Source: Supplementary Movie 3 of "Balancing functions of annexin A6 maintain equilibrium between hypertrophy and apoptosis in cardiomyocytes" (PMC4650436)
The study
The authors treat cultured H9c2 cardiomyocytes with drugs that induce hypertrophy (cell enlargement), mainly the α1-adrenergic agonist phenylephrine (PE, 100 µM, after serum starvation), for up to 72 h. They examine mitochondria, cell death signalling and the calcium-dependent phospholipid-binding protein annexin A6.

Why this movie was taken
It is part of the basic description of mitochondria in H9c2 cells under PE, with no change made to annexin A6. Live cells were loaded with MitoTracker Red, which labels mitochondria (red), and filmed by time-lapse confocal microscopy. Four panels run side by side, separated by vertical bars: A, 0 h of PE; B, 24 h; C, 48 h; D, 72 h. The panels are separate recordings at different treatment times, not one cell followed for 72 h. The printed clock runs from 00:00:00 to 00:05:00, most likely h:min:s, so about 5 min over 26 frames (about 12 s per frame). Scale bar 5 µm.

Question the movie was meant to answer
What are the shape, connections and movement of mitochondria at each duration of PE treatment, and do they differ between panels?

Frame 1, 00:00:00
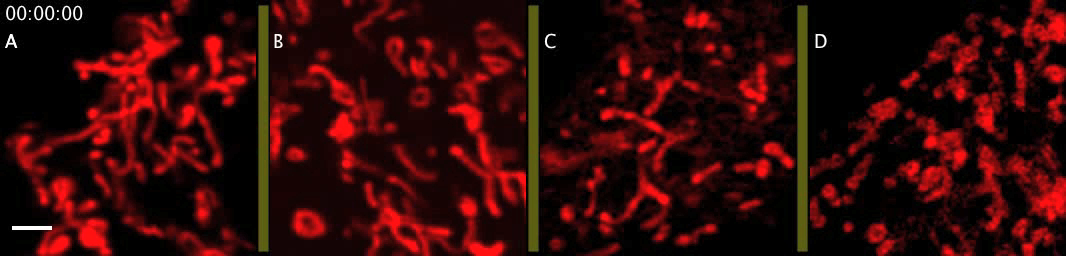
H9c2 cardiomyocytes make most of their ATP in mitochondria, which they keep remodelling. In mammalian cells generally, mitofusins and OPA1 fuse the outer and inner membranes, Drp1 divides the tubules, and motors move them along microtubules. Fusion lets mitochondria share contents, while division allows them to be redistributed or damaged parts to be removed. PE acts through α1-receptors and Gq, raising calcium and driving growth, which could shift this balance. MitoTracker uptake depends largely on membrane potential, so the labelled mitochondria were probably polarised when loaded.

Before PE, the cell holds long tubules that branch and meet in a partly connected network, although some rounded and ring-like mitochondria are already present. At 24 h, the mitochondria are mostly separate rods and curved tubules, with several closed rings. At 48 h, a branched tubule persists among short rods and dots. At 72 h, compact round, ring-like or clustered mitochondria predominate, and few long tubules remain.

This ordering suggests progressive fragmentation, through more division, less fusion or swelling and curling of tubules. However, these are different cells, and a thin optical section can make continuous tubules look broken. Movement and actual fusion or division can be judged only from later frames.

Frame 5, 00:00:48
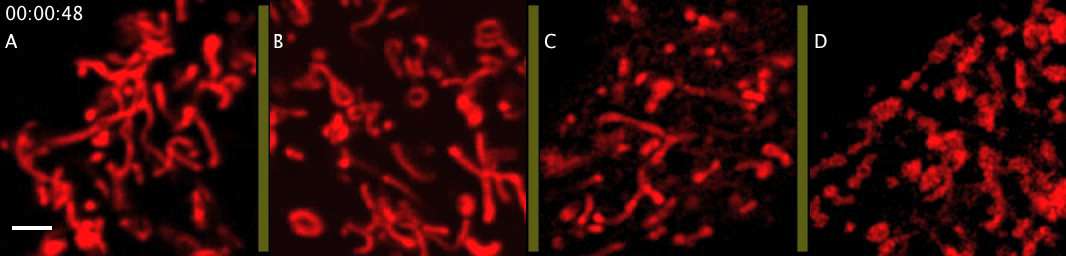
In the 0, 24 and 48 h cells the mitochondria keep their overall form over these 48 seconds, while individual organelles bend, slide and change shape, probably pulled by motors and the cytoskeleton. The 0 h cell keeps its branched network. One descending tubule comes to meet its neighbour end to end by about 00:00:36, which could be fusion or only contact or overlap, since no exchange of contents is tested.

At 24 h, a thin straight tubule beside the ring-bearing group, about 3 µm long at the start, shortens to a faint stub, so it is withdrawn or leaves focus. A small ring-like body becomes a short rod within 36 seconds, by collapsing, opening or tilting. A large ring is drawn briefly into a teardrop at 00:00:36 and rounds up again, so it is deformable but stable. At 48 h, small rods and dots shift around the branched tubules, and by 00:00:12 a thin tubule is visible across most of the roughly 10 µm between a club-shaped mitochondrion and a distant cluster. At 72 h, the compact clusters mostly jostle in place, with no clear long-range transport. This suggests fragmented mitochondria may also be less mobile, but 48 seconds in single cells cannot establish it. No division is clear.

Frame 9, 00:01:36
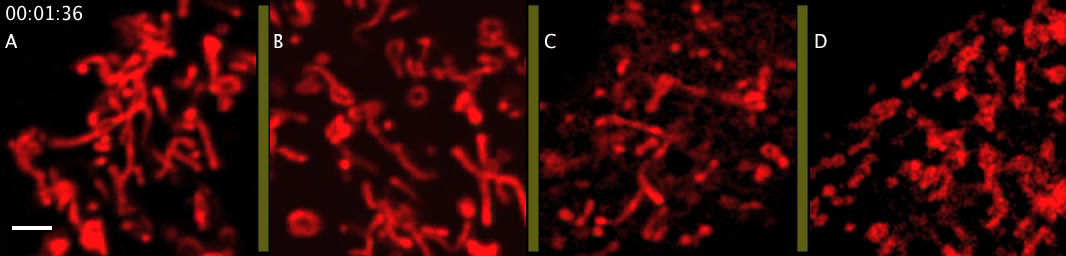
The 48 h cell still appears able to join mitochondria: the club-shaped mitochondrion puts out a short arm toward the near end of the thin tubule that already runs to the distant cluster, the gap closes over about 36 seconds, and the two now look continuous. This could be outer-membrane tethering followed by fusion, but contact, overlap or a link coming into focus would look the same.

In the 0 h cell, a short branched mitochondrion folds into a ring and the forked end of the long tubule gathers into a compact knot. Curling therefore occurs without PE, so rings alone are not a sign of treatment.

At 24 h, the ring-bearing cluster extends an arm toward a curved rod and meets its end by 00:01:36, so even mostly separate mitochondria reach for each other. Nearby, a thin tubule and the rod in line with it, which had looked continuous, come apart at about 00:01:24. A small isolated rod looks pinched into two beads and then becomes a single longer rod, so this constriction did not end in division. The rings persist. At 72 h, the clusters again mainly jostle in place, strengthening the impression of limited movement, though in one cell.

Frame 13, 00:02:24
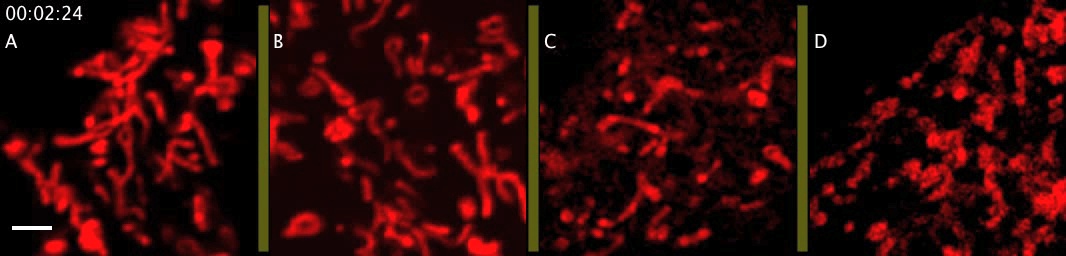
The 0 h cell probably breaks one connection while closing loops elsewhere. The link between the long tubule and the knot at its tip is already thin at 00:01:36. By 00:02:24 the gap is fully dark, and the knot has pulled away toward the cell margin. This is the first plausible division, perhaps by Drp1, though simple separation or a link leaving focus would look similar. The descending tubule also lets go of the neighbour it met earlier, so that meeting lasted only about a minute. A hooked tubule folds back into a closed outline, so untreated mitochondria readily curl.

At 24 h, the arm from the cluster overlaps the curved rod's end at 00:01:48, but by 00:02:00 the two ends lie side by side with a gap between. These are two mitochondria parting after brief contact rather than one tubule dividing in its middle. In other mammalian cells fusion is often followed quickly by fission, called kiss-and-run [PMC3359327], but contact alone fits here. The large ring is again drawn into a teardrop, now from another side.

At 48 h, the newly joined thin tubule dims patchily, so the fusion suggested earlier remains unproven, and the lower fork loses sight of one arm. At 72 h, the clusters still only jostle, with no clear joining or separation.

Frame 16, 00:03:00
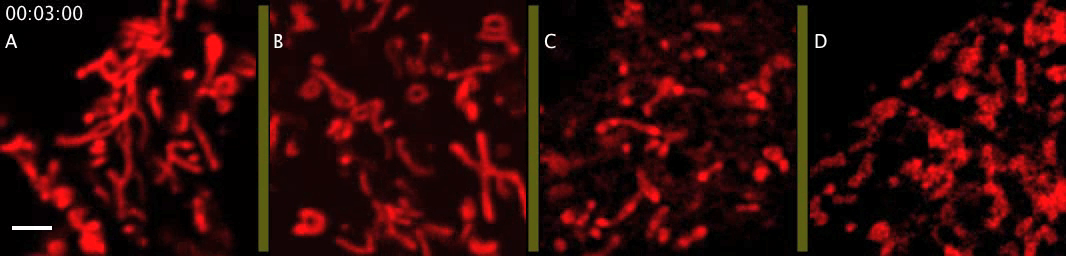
The 48 h cell loses its long thin connection: the middle of the tubule running to the distant cluster fades to near background by 00:03:00, leaving a stub of a few micrometres on the club-shaped mitochondrion. Withdrawal, breakage or a dip out of focus would all look like this. The shorter branched tubules persist.

In the 0 h cell, the club-headed mitochondrion rounds its flat end into a bulb while its neck narrows and dims near the neighbouring ring. Membrane tension or constriction could do this, but the neck does not clearly break. A bright bead at the head of a straight rod draws apart from it, possibly a division, though the bead dims and partly recovers, so movement through focus is as likely. The main branched network persists.

At 24 h, a bent tubule closes into a small loop and meets the end of the rod beside it, forming a chain; this may be tethering before fusion, or only contact. The large teardrop shortens toward a ring again, but with a bright lobe folded against one side, so its recoil is incomplete.

At 72 h, two clusters at the cell margin draw toward each other into a faint arched row, so movement there is not purely jostling, but neither fusion nor directed transport is clear.

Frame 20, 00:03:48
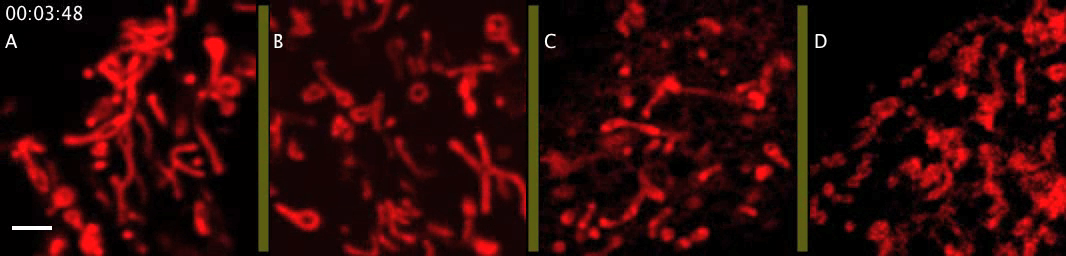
The 48 h mitochondria restore their long connection. The thin tubule again spans roughly 10 µm between the bent tubule's bright head and the distant cluster, faintly by 00:03:24 and more clearly by 00:03:48. A motor may have drawn it out again, since in other mammalian cells kinesin KIF5B extends thin tubules that also retract [PMC7478960], or it may have returned to focus. Fusion at the far end is unproven.

In the 0 h cell, the elongated marginal mitochondrion loses contact with the body below it by about 00:03:24. That body rounds into a sphere, while the upper one shows a hollow, loop-like outline. This could be division, or two touching mitochondria parting. The bead at the tip of one network branch also loses its link and stands apart by about 00:03:48.

At 24 h, the large ring, still notched at 00:03:24, then within about 24 seconds puts out a tail, lengthening overall from about 4.5 to 6 µm and exceeding its earlier teardrops. Local pulling, probably by a motor, would explain this, so a ring can partly return to tubular form.

At 72 h, the arched marginal row becomes more continuous, as the gap between its two clusters fills in. This is slow local spreading over a short gap, and the inner clusters largely stay in place.

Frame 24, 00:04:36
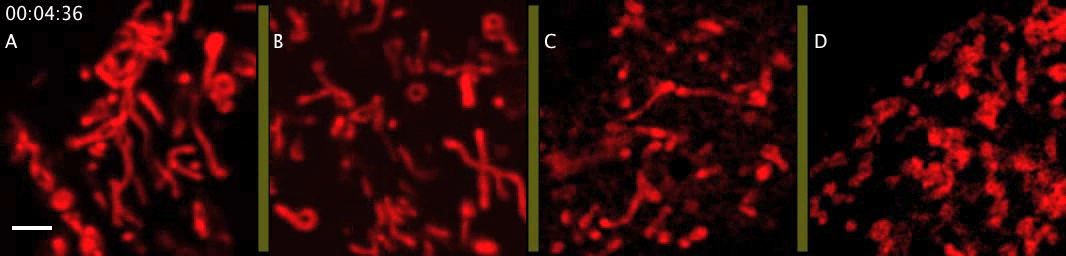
Contact between mitochondria proves reversible in the 0 h cell. The looped marginal mitochondrion touches the spherical body again by about 00:04:24, and the contact thins again by 00:04:36. This weakens my earlier division reading: two separate organelles may simply be meeting and releasing. The knot at its other end is drawn out lengthwise, probably by cytoskeletal pulling. The long tubule that once reached this knot has drawn back its free end by about 1.5 µm since 00:03:00, while the main network persists.

At 24 h, a small ring beside a rod flattens within about 24 seconds and becomes a straight arm, making a Y with that rod. The ring may have opened or collapsed and then fused, but contact or tilting could look similar. The large ring partly retracts its tail, then extends it again, consistent with intermittent pulling against membrane elasticity.

At 48 h, the long connection persists for the full 48 seconds, and the bent tubule's opposite arm lengthens and thins toward the neighbouring tubule, so these mitochondria still extend. At 72 h, the bridge in the arched marginal row fades again by about 00:04:24, so that joining was not lasting or left focus. The other clusters change outline locally but keep their positions.

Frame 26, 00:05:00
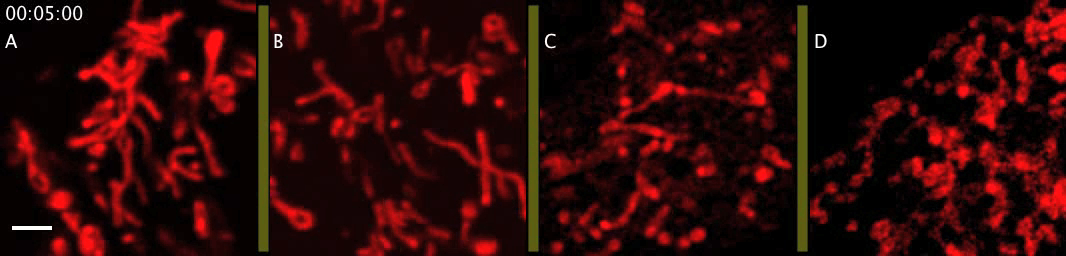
The 48 h mitochondria keep making contacts: the bent tubule's arm reaches its neighbour by 00:04:48, and by 00:05:00 the two meet in a narrow V. This could be tethering before fusion, or only overlap. The long connection still spans the gap.

In the 0 h cell, the branched network reaches the bead again and looks joined to it within 12 seconds. The same bead had been linked to this branch until it came apart more than a minute ago, so this link too is reversible. At 24 h, the crossing tubule extends its free arm by about 2 µm, most of it in the last 12 seconds, and loses its blunt tip, probably by motor pulling. The large ring's tail lengthens once more and now touches small mitochondria beyond it. A small ring, round for the whole recording until now, is suddenly drawn to a narrow, bright point. This resembles the large ring's teardrops, though a tilt in one frame could mimic it.

The 72 h clusters again only reshape locally. Across five minutes, the recordings fit a shift from networks to compact mitochondria, with extension retained at 48 h and movement clearly smaller only at 72 h. Single cells and thin sections cannot establish reduced fusion or increased division.

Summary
H9c2 mitochondria are a remodelling population: fusion, division and cytoskeletal pulling set their form, and PE may shift this balance through Gq and calcium. Chronic adrenergic stimulation fragments mitochondria in other cardiac preparations [PMC6316402]. Each panel largely keeps its layout for five minutes, so the larger differences lie between recordings.

The 0 h cell keeps a branched network. Its long tubule separates from a knot at the cell margin by 00:02:24 and stays apart to the end, a plausible division, while other contacts there form and release within a minute or two. At 24 h, rods, curved tubules and rings predominate, an arm meets a rod at 00:01:36 and parts by 00:02:00, and a large ring puts out a tail by 00:03:36 and keeps it. At 48 h, branched tubules coexist with dots. A thin link spans about 10 µm by 00:00:12, is lost around 00:03:00 and is back by 00:03:36, so it moved through focus or retracted and re-extended. At 72 h, compact clusters reshape locally with few tubules; two marginal clusters bridge a short gap by 00:03:36, but the bridge fades by 00:04:24.

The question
The movie answers this partly. Shape differs most clearly: the 0 h network, the 24 h rods and rings, the 48 h mixture and the 72 h compact clusters are all present at 00:00:00 and still recognisable at 00:05:00. Apparent connection falls overall, but not steadily, because long tubules persist at 48 h. Movement differs mainly at 72 h: over 60 seconds, small mitochondrial regions shift by a median of about 0.5, 0.45 and 0.4 µm at 0, 24 and 48 h, but 0.2 µm at 72 h, where almost none exceed 0.5 µm. Noise in the 72 h recording does not explain this. The result fits fragmentation that precedes loss of movement. One field per time, thin sections, fading of the 24 h signal by about a quarter and no time-matched untreated cells prevent attributing it firmly to PE or measuring fusion and division rates.

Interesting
First, the large 24 h ring stretches into teardrops, recoils, then holds a tail that touches neighbours at 00:05:00, when a small ring is also drawn to a point. Such rings may be elastic, motor-pulled bodies able to return to tubular form. I am confident of the large ring's deformation, not the cause. Imaging with labelled microtubules, before and after nocodazole, would test this.

Second, the 48 h link disappears and returns. It could be a thin mitochondrial bridge that permits exchange, perhaps like the kinesin-driven tubules that extend and retract in other cells [PMC7478960], or a tubule merely passing through focus. My confidence in a functional bridge is low. Fast z-stacks and matrix photoactivatable GFP would show continuity and exchange.

Third, rings occur before PE and can form by folding within minutes, as at 0 h by 00:01:36, while many 72 h bodies look hollow. Rings may reflect stress from serum starvation or illumination, and hollow bodies may be swollen; the cause is uncertain. Unstarved and low-light controls, membrane-potential and ROS probes, and electron microscopy would separate these possibilities.

